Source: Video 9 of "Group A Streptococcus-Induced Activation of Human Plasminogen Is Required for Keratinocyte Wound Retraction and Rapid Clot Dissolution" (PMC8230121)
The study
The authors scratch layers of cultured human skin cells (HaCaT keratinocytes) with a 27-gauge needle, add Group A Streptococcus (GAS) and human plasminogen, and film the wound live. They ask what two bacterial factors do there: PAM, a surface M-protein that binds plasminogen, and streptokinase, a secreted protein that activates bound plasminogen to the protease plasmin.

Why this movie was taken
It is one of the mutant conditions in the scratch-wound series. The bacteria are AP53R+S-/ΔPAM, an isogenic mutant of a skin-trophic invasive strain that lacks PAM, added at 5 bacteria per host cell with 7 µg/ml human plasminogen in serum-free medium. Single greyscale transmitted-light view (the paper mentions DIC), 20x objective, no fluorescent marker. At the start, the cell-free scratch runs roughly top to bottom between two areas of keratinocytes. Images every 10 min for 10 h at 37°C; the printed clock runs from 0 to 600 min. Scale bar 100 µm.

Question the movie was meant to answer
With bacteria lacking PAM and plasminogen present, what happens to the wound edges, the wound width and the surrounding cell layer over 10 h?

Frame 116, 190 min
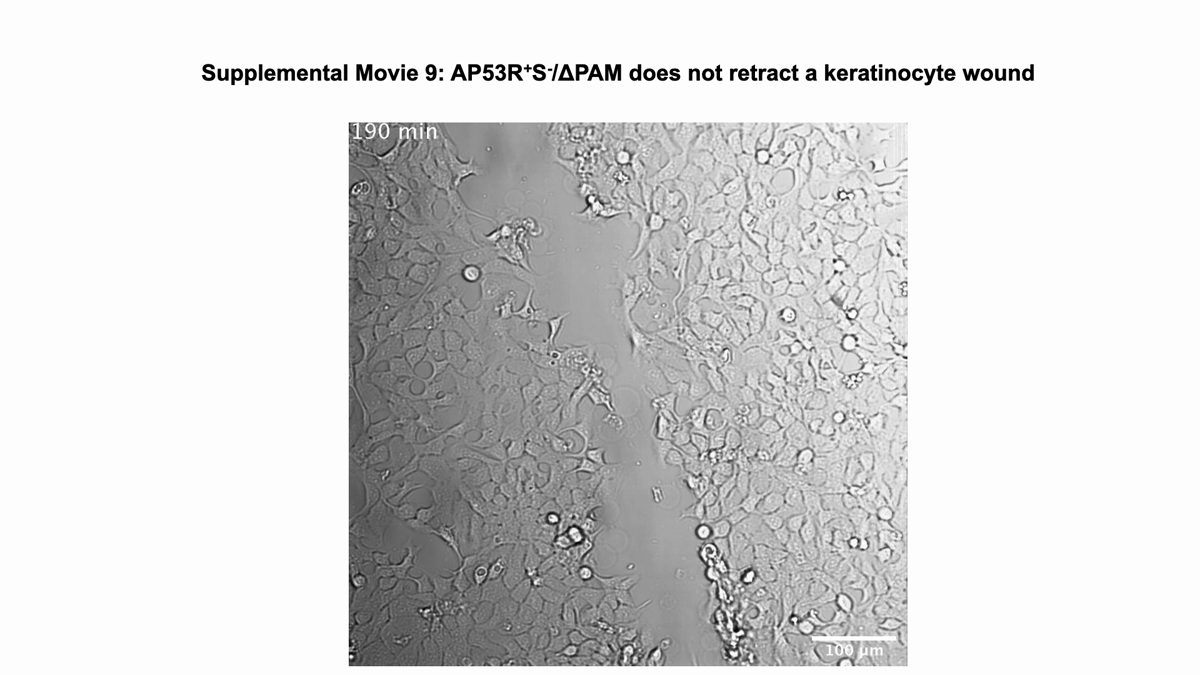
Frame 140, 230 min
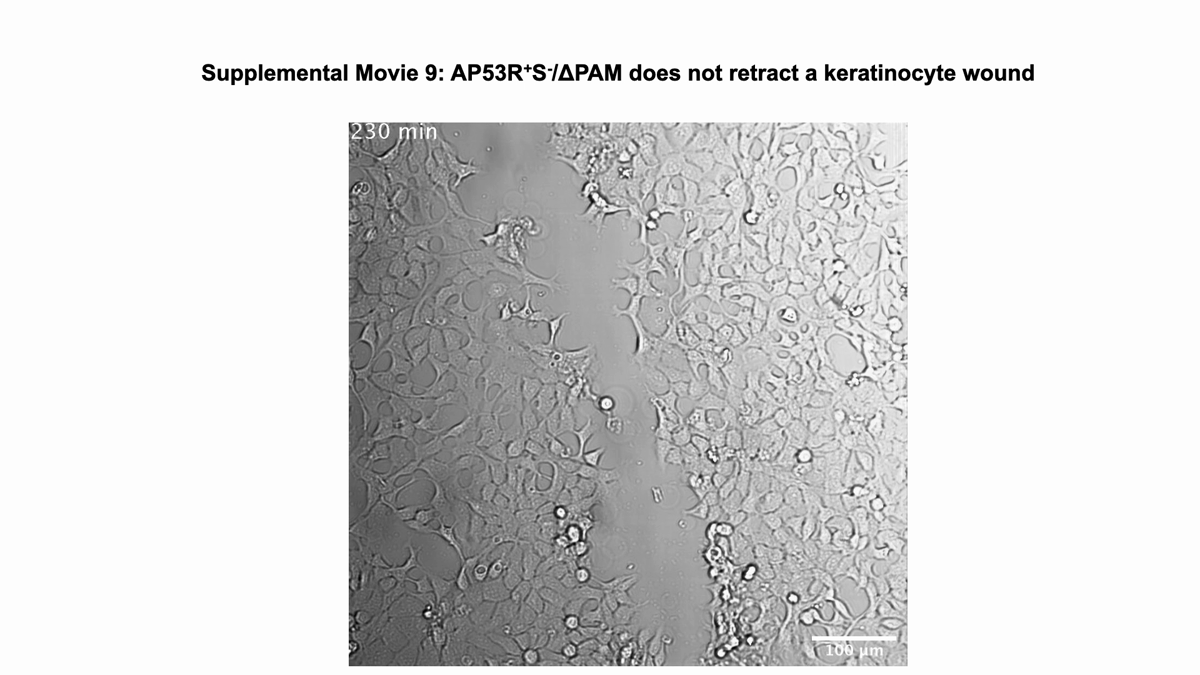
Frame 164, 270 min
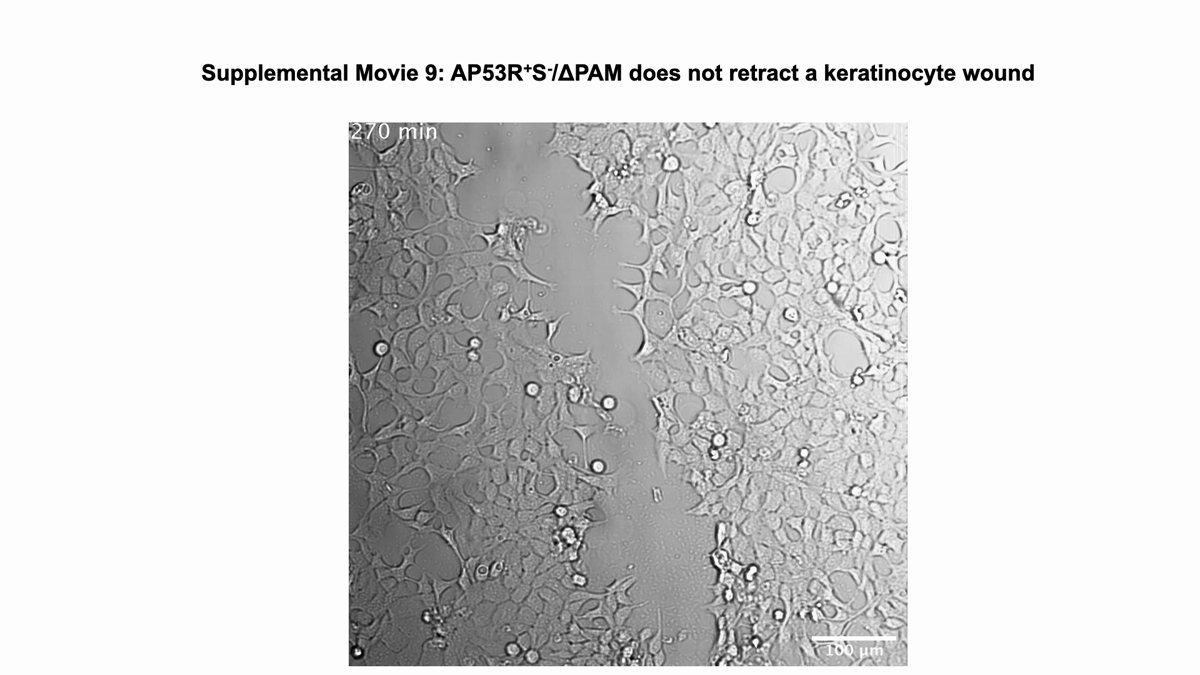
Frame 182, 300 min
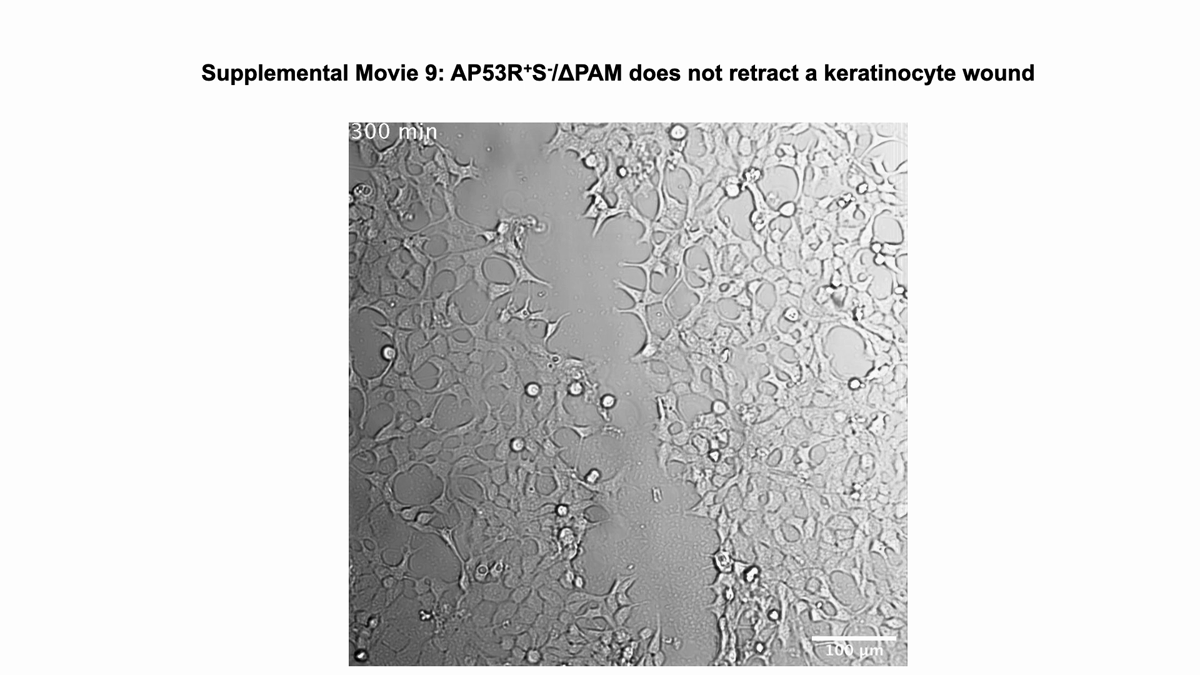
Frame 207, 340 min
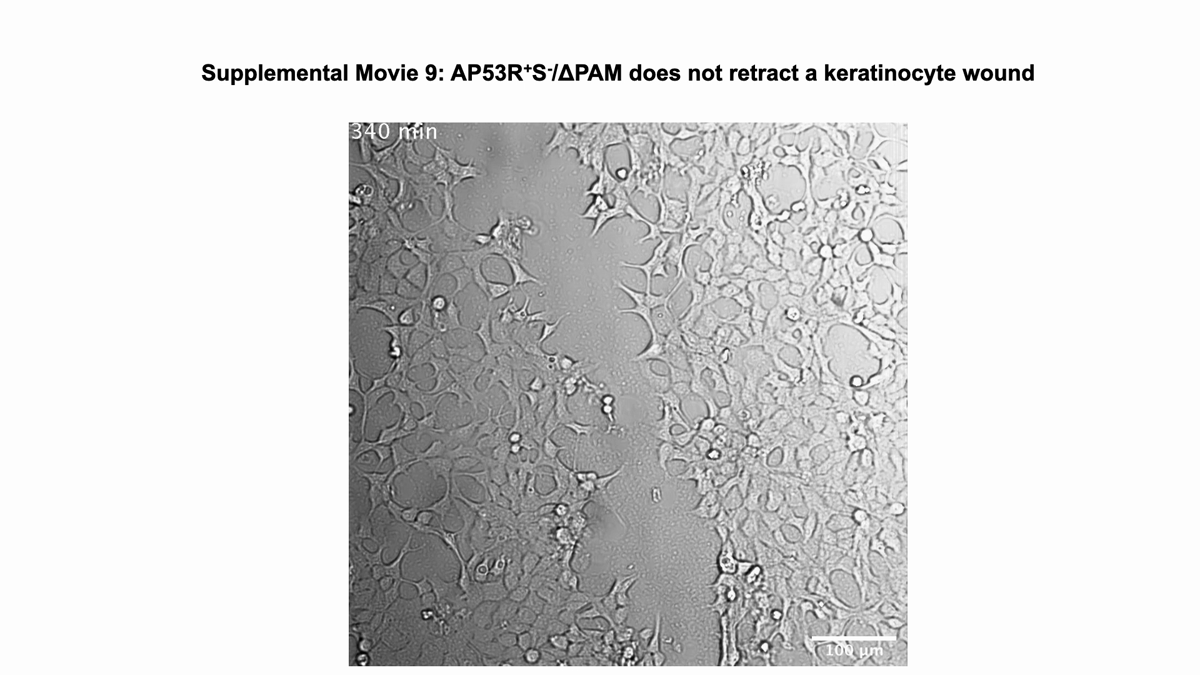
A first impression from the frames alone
The monolayer perforates from within and coarsens into round holes bordered by multicellular cords, as in tissue dewetting. Seen: small rounded openings appear inside sheets with no free edge nearby. They enlarge, become rounder and end up separated by thin taut cords; at the far right, tissue between two holes opens near the end. Inference: contractile tension nucleates and grows holes across the layer, so damage is not confined to the wound edge. Wound width therefore misses much of the response, and a mutant scored as non-retracting still has a strong tissue phenotype. The background does not mention interior perforation.

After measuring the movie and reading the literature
Holes open inside skin-cell sheets given plasminogen
In single films of cultured skin-cell sheets given human plasminogen or plasmin, round holes open well inside the sheet in 5 of 5 films, including the one film without added bacteria, while the one film without plasminogen shows only irregular gaps; why the holes form was not tested.

What cannot be tested here comes first: no film has a plasmin or myosin inhibitor, medium alone, or a replicate field. The cause of the holes is therefore inference.

The observation is real. In the dPAM movie the right-hand sheet is almost closed at frame 97; smooth openings appear by frames 121-140 (200-230 min), grow in place and round up until cords of cells separate many holes. Nine of nine traced holes were larger at frame 366 than at 158, one rising from 1,368 to 5,533 um2, though several shrank in outline over the last interval. Three of nine traced back to nothing; the rest cannot be separated from earlier gaps or smooth cells, and one gap is visible at frame 1, as expected at 90% confluency. Three whole-field methods failed, so no total area is claimed. Coarsening, meaning small holes lost to large ones, was not shown.

Round interior holes appear in 5 of 5 fields with plasminogen or plasmin: dPAM, wild type (by eye only), streptokinase mutant, no added bacteria, and plasmin alone, within about 10-20 minutes. The one field with bacteria but no plasminogen lacks them. But its irregular gaps also enlarged, one from about 1,700 to 8,275 um2, so area growth does not separate it; only shape does (median circularity 0.42 against 0.59-0.72, hand-picked and unblinded). That field is grainy and turns static after about 300 min. The pattern therefore favours, without proving, a role for plasminogen.

Since holes occur without PAM, without streptokinase and without added bacteria, one field each, the likeliest source of plasmin is the keratinocytes themselves; trace plasmin in the preparation, and serum withdrawal, remain live rivals. Contractile tension is read from concave rims only.

The paper measures wound width at three places in one representative movie and does not mention interior holes, yet Supplementary Figure 2 and Figure 4 show them. It states that neither mutant can generate plasmin; that may hold for the bacteria without holding for the whole culture.

The phenomenon is of a known kind. In 1979, 3T3 monolayers given urokinase and plasminogen, or plasmin, broke into thick cords around bare areas, with a milder effect of plasminogen alone ascribed to the cells' own activator. Hole opening by contraction without added protease is also known. What I did not find in the open papers searched is the live keratinocyte case, hidden in this assay's negative conditions. Medium-alone fields, aprotinin or tranexamic acid, and a urokinase blocker would settle it.

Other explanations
1. Serum withdrawal or imaging stress in a 90%-confluent layer, with plasmin secondary: FOR, all movies serum-free, gaps pre-exist, M3 gaps also enlarge; AGAINST, no round network in M3, and plasmin gives it in minutes. Main cause 0.25; contributor, likely.
2. Bacterial toxicity: FOR, rounded bright cells near some M9 holes; AGAINST, holes in the one field without added bacteria, and with plasmin alone. 0.05 as main cause. Late particles in the M4 furrow look like debris; contamination cannot be excluded.
3. Secreted streptokinase from dPAM bacteria activating hPg in solution: could add to M9 (holes more extensive than in M8, by eye); cannot explain M4 or M8. 0.4 as an added contribution in M9.
4. Trace plasmin in the hPg preparation: fits M4 and M8 as well as host activation does; 0.25.
5. Artefact (focus, drift, grain): 0.02.
6. Cell migration leaving gaps: fits the irregular M3 gaps; AGAINST in M9, concave taut rims and growth in place; 0.05.

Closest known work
PMC2009998 (opened), nearest: confluent 3T3 monolayers given urokinase + plasminogen, or plasmin, are disrupted and form 'thick cords with large areas of the growth surface almost devoid of cells', by partial detachment; plasminogen alone has a weaker effect through the cells' own activator. Same: plasminogen/plasmin opens cord-bordered bare areas without bacteria. Differs: mouse fibroblasts, days, serum supplements, not infection. Left as new: the live sequence in human keratinocytes over hours, and that it sits in the 'negative' conditions of this wound assay.
PMC10008632 (opened): contractility opens holes in smooth-muscle sheets, modelled as fracture then dewetting; spontaneous, no protease.
PMC2486324 (abstract only): keratinocytes activate plasminogen; plasmin affects migration; no holes in the part seen.
PMC3568866 (abstract only): plasmin retracts and detaches glial cells.
PMC4731814 (abstract only): plasminogen helps GAS localise at tricellular junctions.
PMC8230121 (source, opened).

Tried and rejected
Texture thresholding and inscribed-circle detection missed visible holes and were fooled by dust and grain; discarded. Ray outlines: not usable are M8 hole 3 (leaked into the wound), M1 holes 0-2, M2 holes 4-6 and M3 seed 2 (mis-seeded or edge), and early values of M4 holes 1-3 (smooth cells). Notched outlines underestimate area and roundness. 'M3 is simply dead' is not supported before about 300 min. Repeated frames are display padding, about 6 per time point.

